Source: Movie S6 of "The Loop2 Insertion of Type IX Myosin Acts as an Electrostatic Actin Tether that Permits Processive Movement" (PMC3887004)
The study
The authors purify head constructs of the single-headed class IX myosin of Caenorhabditis elegans (Myo IX) from Sf9 insect cells and use in vitro motility assays to test what two class-specific parts of the head, an N-terminal extension and a large loop2 insertion, do for its motor properties.

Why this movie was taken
It is the example with the complete, undeleted Myo IX head in the quantum dot assay, which looks at the motor directly. No cells are filmed. Rabbit muscle actin filaments labelled with TRITC-phalloidin are fixed to a flow-cell surface with NEM-HMM. Biotinated Myo IX head, premixed with streptavidin-coated Qdots 525 (2 Qdots per head, so most carry no more than one head), is added with 2 mM ATP. Filaments appear red; the Qdot signal is presumably green, but the colours are not stated. Single panel, TIRF-equipped microscope. The methods give one image every 5 s for this assay; the file may repeat frames, and no clock or scale bar is stated.

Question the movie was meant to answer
How do Qdots carrying the Myo IX head behave in relation to the actin filaments over time in the presence of ATP?

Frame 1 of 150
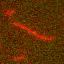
The system is a reconstituted motor track: actin filaments are held to the glass by NEM-HMM, a chemically inactivated myosin fragment that grips actin without pulling it, so any directed travel along a filament must come from added Myo IX. Each Myo IX head couples ATP hydrolysis to actin binding, a power stroke and release. A single-headed motor normally diffuses away once it detaches, because no second head keeps hold of the track. In other work, class IX myosins have nonetheless been reported to move processively, and the large loop2 insertion has been proposed to tether the head to actin through its weakly bound states. With mostly one complete head or none per Qdot, the assay asks whether a head only binds and leaves, stays stuck, or takes many steps before letting go.

At this moment the track appears unoccupied. TRITC-phalloidin marks one long, gently curved filament and two short actin pieces nearby, but no discrete Qdot spot stands out from the noise on any of them. Motors are probably still in solution, between binding events, or carried by Qdots in a dark blink. The filament's polarity is unmarked, so direction relative to its plus end cannot be read from this image alone.

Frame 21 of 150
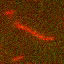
The track still carries no recognisable motor: no Qdot spot persists on the long filament or on either short piece, so neither a stuck head nor a moving one has appeared. That is plausible if single heads land rarely, since most Qdots should carry one head or none. A landing shorter than the gap between exposures, or one during a dark Qdot blink, could also be missed.

The actin itself stays in place along most of its length, as expected if NEM-HMM holds it at several points without pulling. The exception is the long filament's end nearest the upper short piece, which becomes fainter and broader while the opposite end keeps its position. This tip is probably untethered beyond its last NEM-HMM contact and swings by thermal motion, in and out of the thin TIRF layer. With no Qdot there and no sliding of the whole filament, the change gives no evidence of Myo IX activity, and shortening cannot be concluded from it.

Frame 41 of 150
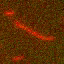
The track remains empty of detectable motor. No Qdot spot settles on the long filament or either short piece and persists or advances, so this interval shows neither processive travel nor a stalled head. Waiting for a rare productive landing is still the simplest reading, though brief contacts between exposures would escape notice.

The actin behaviour strengthens the loose-tip explanation. The long filament's end near the upper short piece becomes distinct again, lies flatter and reaches a little farther out, then bends back into a steeper, fuzzier position, while the opposite end stays nearly in place. That recovery argues against lasting shortening, and a reversible swing with no accompanying slide of the filament is what thermal bending beyond the last NEM-HMM attachment would produce. The upper short piece also changes outline without leaving its site, so it is probably held at only part of its length. The anchored actin therefore remains a usable, stationary reference for any Qdot that lands.

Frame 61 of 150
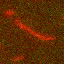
The track still has no detectable Myo IX motor. No discrete Qdot spot lands and persists on the long filament or the short pieces, and none advances along them. The brief speckles along the actin are no stronger than the surrounding noise, and since neighbouring movie frames can repeat one exposure, a speckle seen in both does not show that a head has stayed bound.

The actin shows more of the same thermal motion. The long filament's loose end lies flatter, swings up toward the upper short piece, drops back, then rises again and blurs, while the opposite end keeps its place. This back-and-forth, with no net travel, fits passive bending rather than a motor pulling. The curvature changes toward mid-filament as well, so the poorly held stretch is probably longer than the tip alone. A future Qdot there would have to move relative to the filament itself, because sideways drift with the actin would not be motor stepping.

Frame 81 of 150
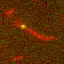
A Myo IX head has probably now captured the long filament and begun working inward from its loose end. A Qdot first appears as a smear beside that end, then as a compact spot just off the filament, and finally directly on actin, farther from the tip.

The early offset does not have to mean the head was unbound. The smear lies toward the tip's upswung position, and the later spot lies toward its lower position. A Qdot riding the swinging tip would produce this if the actin and Qdot images were not simultaneous, which is my guess. As the Qdot reaches less mobile actin, its spot sharpens and coincides with the filament.

The inward shift while the opposite end stays put is the first hint of processive travel. With so few distinct exposures, though, one-dimensional diffusion, detachment and rebinding, or a second Qdot remain possible. Continued advance in the same direction along the anchored stretch would favour motor stepping.

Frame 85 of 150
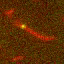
The Myo IX Qdot shows no new step: it stays on the same part of the long filament, inward of the loose end, and neither the actin nor the short pieces move. This cannot be read as a pause or a tightly stuck head, because even the background noise pattern is nearly unchanged, so these movie frames most likely repeat one exposure and little or no new experimental time has passed.

The interval therefore neither strengthens nor weakens the case for processive travel, and it adds no measure of how long the head stays bound. What remains is the single observation that the Qdot coincides with actin, as expected if its head is attached. The next distinct exposure will be more telling: further inward advance would favour directed stepping, a return toward the tip would favour diffusion, and an unchanged position would be the first real sign of a pause.

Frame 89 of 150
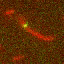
The Qdot-bound head stays on the long filament and probably lies slightly closer to the anchored end, consistent with continued inward stepping but not yet proof of it. The one distinct new exposure shows the Qdot nearer that end, while much of its displacement is sideways, in the same direction as the upswing of the loose actin tip. The bending filament therefore carries its passenger, and only the small remainder, a few percent of the filament's length, could be travel along actin. Diffusion along the filament or a chance rebinding could cover so short a distance too.

The Qdot remains a single compact spot, with no reliable sign of a second one beside it, so one labelled particle is enough to explain the signal. The actin beneath it still swings with the tip, which limits what this shift can prove. The absence of a return toward the tip mildly favours directed movement; the well-anchored stretch ahead will be a cleaner test.

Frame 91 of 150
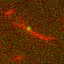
The Myo IX head has most likely advanced along the long filament, giving the clearest sign so far of processive travel. In the one new exposure, the Qdot lies distinctly closer to the anchored end, by about a tenth of the filament's length, and nearly all its displacement follows the filament axis. Meanwhile the loose tip drops back to a flatter, blurred position and the anchored stretch barely moves. Bending would have carried a passive Qdot mainly sideways with the actin, so it does not easily explain this inward shift.

A single head covering this distance without being lost fits repeated ATP-driven steps with something, perhaps loop2, keeping it near actin between them. The movie does not show that tether, and biased-looking diffusion or rapid rebinding remains possible. The Qdot is roughly a quarter dimmer, probably from blinking or noise rather than unbinding.

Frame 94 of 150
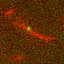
The Myo IX head shows no new movement. Its Qdot remains on the long filament at the inward position it had just reached, and the loose actin tip keeps the same blurred, flatter shape. Since a freely swinging tip should not hold its outline between exposures 5 s apart, and the background noise also recurs almost unchanged, these movie frames most likely repeat one exposure. The stillness is therefore neither a pause in the ATPase cycle nor evidence of a tightly bound head.

The case for processive travel still rests on the earlier inward shifts. The next distinct exposure should be a cleaner test, because the actin ahead of the head is steadier: further advance there could hardly be blamed on filament bending, while a backward shift would favour diffusion.

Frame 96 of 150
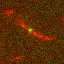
The Myo IX head has taken another short advance along the long filament toward its anchored end, strengthening the case for processive travel. In the single new exposure, the Qdot lies slightly farther inward and still on actin, an advance less than half as long as the one before. Meanwhile the loose tip swings from its flatter, blurred position to a steeper one, while the actin ahead of the Qdot barely moves. An upswing would carry a passive Qdot sideways with the tip, so bending does not readily explain this shift along the filament.

Inward displacements over successive distinct exposures, with no return, are what repeated ATP-driven steps in one direction would produce, with the head kept near actin between them. The uneven lengths could come from variable waiting between ATPase cycles, or from actin and Qdot not being imaged at quite the same moment. A few short displacements could still arise by biased-looking diffusion or rapid rebinding.

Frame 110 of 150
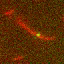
The Myo IX head is very probably travelling processively: its Qdot advances twice more toward the anchored end of the long filament, by roughly similar distances over two new distinct exposures. The loose actin tip first flattens, then swings steeply back, yet the Qdot moves inward both times and now sits on actin that barely shifts. Filament bending can therefore be largely excluded as the cause, and diffusion becomes less likely because it should produce reversals.

Each advance covers about a tenth of the filament and is longer than the width of the Qdot's own diffraction-blurred image, so it probably exceeds one nanometre-scale power stroke many times over. Many ATPase cycles likely fit between exposures while something keeps the head near actin. More than one head on this Qdot cannot be excluded. If the direction is the plus-end one reported for this worm myosin in other work (PMC9775386), the anchored end would be the plus end. The Qdot's image is tighter than when it first met the filament, as expected for cargo that has left the swinging tip for well-held actin.

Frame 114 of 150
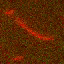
The Myo IX Qdot has vanished from the long filament, so either the head let go of actin or its Qdot went dark while the head stayed bound. No spot remains at its last site, farther along toward the anchored end, or on the short pieces. The actin is still distinct, which makes loss of focus an unlikely cause. The Qdot-channel background dips slightly across the whole field in the same exposure; that is probably far too little to hide so bright a spot, though a change in Qdot excitation or detection is not strictly excluded. All the new movie frames appear to repeat one exposure, so this is a single missed detection, too little to separate unbinding from a blink.

If the head did detach, it did so with actin still ahead, so the run ended by chance release rather than at the end of its track. That would fit a single-headed motor whose tether keeps it near actin for many cycles but eventually fails, probably during a weakly bound state. A Qdot reappearing farther inward, at a distance matching its earlier advances, would instead favour blinking during continued travel.

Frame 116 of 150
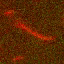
The Myo IX head has more probably let go of actin than simply been hidden by a dark Qdot. A second distinct exposure shows no compact Qdot spot at its last site, farther toward the anchored end or on the short pieces. The slightly stronger Qdot-channel haze over the anchored end is too diffuse to count as a reappearance. A longer blink remains possible, and two blanks cannot settle it. If the head did detach, its run covered several exposures and then ended with no sign of backward travel, as expected if whatever keeps the head near actin fails now and then.

The actin's loose end drops from its steep position to a flatter, blurred one with no Qdot visible on it, while the anchored stretch holds. This is the same swing seen before any motor landed, so it supports thermal bending rather than pulling by the Myo IX head.

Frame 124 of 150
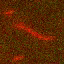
The track again carries no detectable motor, which makes release of the Myo IX head more likely than a dark Qdot. The one distinct new exposure is the third blank in a row, with no compact spot at the last site, on the anchored stretch ahead or on the short pieces. The faint Qdot-channel haze over the anchored end has weakened as well, so it was probably noise rather than a head continuing its run. A long blink is still possible. A head moving on unseen at its earlier pace would by now have covered most of the remaining third of the filament but probably not reached its end, so arrival at the end need not be invoked; the exact release point stays unknown.

No other Qdot has landed, consistent with productive binding being rare at this motor density. Without cargo in view, the loose actin tip still flattens and blurs while the anchored end holds, again as expected from thermal bending rather than motor pulling.

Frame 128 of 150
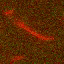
The track remains without a detectable Myo IX head, so release from actin is now the stronger reading. The one new exposure is the fourth blank in a row, with no compact Qdot spot on the long filament or the short pieces. If exposures are 5 s apart, the Qdot has been missing for at least about 15 s. A blink that long is possible for a Qdot, but this one stayed detectable throughout its run. The blanks cannot show whether the head stepped on unseen before letting go.

The bare actin keeps moving where it is poorly held. The long filament's loose end swings from its flat position back up toward the upper short piece, while the opposite end stays nearly in place. The lower short piece now shows a bent, faint extension at one end, probably a loose segment entering the TIRF layer. Such motion without any visible Qdot again fits thermal bending, though unlabelled heads would not be seen.

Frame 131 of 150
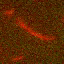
The track still carries no detectable Myo IX head, so release from actin remains the best reading. The one distinct new exposure is the fifth blank in a row, with no compact Qdot spot on the long filament or either short piece. At 5 s per exposure, the Qdot has now been missing for at least about 20 s, which makes a single dark blink less likely but not impossible.

The actin keeps bending without visible cargo. The long filament's loose end rises to a steeper, more curved position, while the middle stays in register. The opposite end looks fainter and reaches slightly farther out, so its last stretch may also be loosely held; a small lengthwise shift or noise could look the same. The lower short piece loses its bent extension, as expected if a loose segment left the TIRF layer, although the extension may have been noise.

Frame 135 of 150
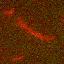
The system shows no new activity: the long filament keeps the same steep, curved loose end, the short pieces hold their shape, and no Qdot spot appears on any of them. The background noise also recurs almost unchanged, so these movie frames most likely repeat the exposure already described, and little or no experimental time has passed.

This interval therefore cannot count as a sixth blank and does not lengthen the Qdot's measured absence. Release of the Myo IX head from actin remains the best reading, with a long blink still possible. The still tip does not mean that NEM-HMM has now captured it. Whether the fainter opposite end is loosely held also stays open until a distinct exposure shows it moving or holding its place.

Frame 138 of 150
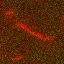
The track still carries no detectable Myo IX head, and release from actin remains the best reading. The one distinct new exposure is the sixth blank in a row, with no compact Qdot spot on the long filament or the short pieces, so at 5 s per exposure the absence now spans at least about 25 s. A small Qdot-channel speck does appear at the field edge beyond the anchored end, but it lies well away from visible actin. It could be noise, or a Qdot passing near or sticking to the glass, and nothing links it to the head that was lost.

The long filament's loose end drops from its steep, curved position to a flatter, blurred one, confirming that NEM-HMM has not captured it. The opposite end stays faint but nearly in place, so the suggestion that it too is loosely held gains no support. Again the actin bends without sliding and without visible cargo, as thermal motion predicts.

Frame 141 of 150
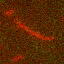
The track still carries no detectable Myo IX head, and release from actin remains the best reading. The one distinct new exposure is the seventh blank in a row, so at 5 s per exposure the Qdot has been missing for at least about 30 s. A faint Qdot-channel tint at the long filament's loose tip is no stronger than the background and does not count as a new landing. The speck beyond the anchored end is gone, so a Qdot stuck to the glass becomes less likely, leaving noise, a passing Qdot or a blink.

The loose tip swings back up toward the upper short piece, while the middle stays nearly in register. The opposite end becomes more distinct again at almost the same place, so its earlier faintness was probably noise or a slight change in height within the TIRF layer, not lasting detachment. Reversible bending without sliding or visible cargo again fits thermal motion of actin held at only some points.

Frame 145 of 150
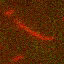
The system shows no new activity. The long actin filament keeps its raised loose end, the short pieces hold their outlines, and no Myo IX-bearing Qdot appears on any of them. Background noise also recurs almost unchanged, so these movie frames most likely repeat one exposure. The actin looks slightly softer in the last one, but it does not move, which points to re-encoding rather than a new thermal swing.

This interval therefore adds no eighth blank and does not extend the Qdot's measured absence of at least about 30 s. It gives no sign that NEM-HMM has captured the loose tip either. The faint Qdot-channel tint there weakens with the same softening and gains no support as a landed head. Release after a run of several exposures remains the best reading for the Myo IX head, with a long Qdot blink still possible.

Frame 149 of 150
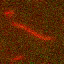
The Myo IX head has not returned to view, so the movie nears its close on bare actin, with a single run as its evidence. The one distinct new exposure is the eighth blank in a row: no compact Qdot spot lies on the long filament or the short pieces, and at 5 s per exposure the absence now spans at least about 35 s. Release after many ATPase cycles remains the best reading. A speck at the field edge below the lower short piece is off the actin and hardly above noise.

The long filament's loose tip drops from its raised position to a flatter, straighter one, and both short pieces change outline without leaving their sites. The opposite end fades slightly but stays put. Bending thus continues without visible cargo or sliding, whereas the Qdot's repeated inward shifts occurred along the filament. That contrast supports processive travel by Myo IX, although one run cannot establish its typical speed or run length, or show that loop2 is the tether.

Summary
NEM-HMM holds actin on the glass without pulling it, so a Qdot can travel along a filament only through its own Myo IX head or by diffusion. From frame 1 to 70 the track carried no detectable motor. At frame 71 a Qdot appeared beside the long filament's loose end, and by frame 81 it lay on the actin. It moved inward in successive distinct exposures to frame 110, covering a little over a third of the filament without visible reversal. If exposures are 5 s apart, these on-actin positions span about 25 s. By frame 114 the Qdot was gone, and it stayed missing through frame 149, at least about 35 s.

Repeated ATP-driven steps, with something keeping the head near actin between them, best explain the run; release best explains its end. The loose tip bent back and forth before, during and after it, while the filament did not slide, as expected from thermal motion.

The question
The Qdot associates with one actin filament, moves along it in one direction over several exposures, and then disappears with about a third of the filament still ahead. Compare frames 85 and 110: the spot shifts far along the filament while the opposite end holds. Frames 89, 91 and 96 show intermediate positions, and frames 114 to 149 show the loss.

The movie answers this clearly for one Qdot, but only partly for the motor. It supports processive travel by a probable single head. It cannot prove head number, exclude a long blink, reveal filament polarity, or give typical speed and run length. The Qdot-channel background also dips slightly as the spot is lost, so a detection change is unlikely but not excluded. It has no no-ATP control.

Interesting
1. The run ended before the filament did. The head may have a constant chance of release per ATPase cycle, or may have met an NEM-HMM head blocking its path. In the companion movie of the head lacking the N-terminal extension, a Qdot instead stops short of the filament's end and stays, so stopping need not mean release. Confidence is low. Many runs at varied NEM-HMM density and salt would separate these, with two-colour Qdots to exclude blinking.

2. The Qdot first appeared near the loose end. In that companion movie two Qdots also first appear near a loose end and move inward. Actin free of the glass may be easier to capture, or long runs may simply be noticed when they start at the trailing end of the track. Confidence is low, with three landings. Mapping landings on suspended and surface-held actin would test it, with polarity marks to show direction.

3. The head kept advancing while the loose end bent. Advances per exposure ranged from about 3 to 11% of the filament's length, and only the last two were alike, so a steady rate is not established. Its attachment may tolerate a moving track. Confidence is moderate for the motion, low for the rate. Faster imaging with nanometre tracking, across ATP concentrations, could test whether rate follows ATP binding and whether bending alters release.

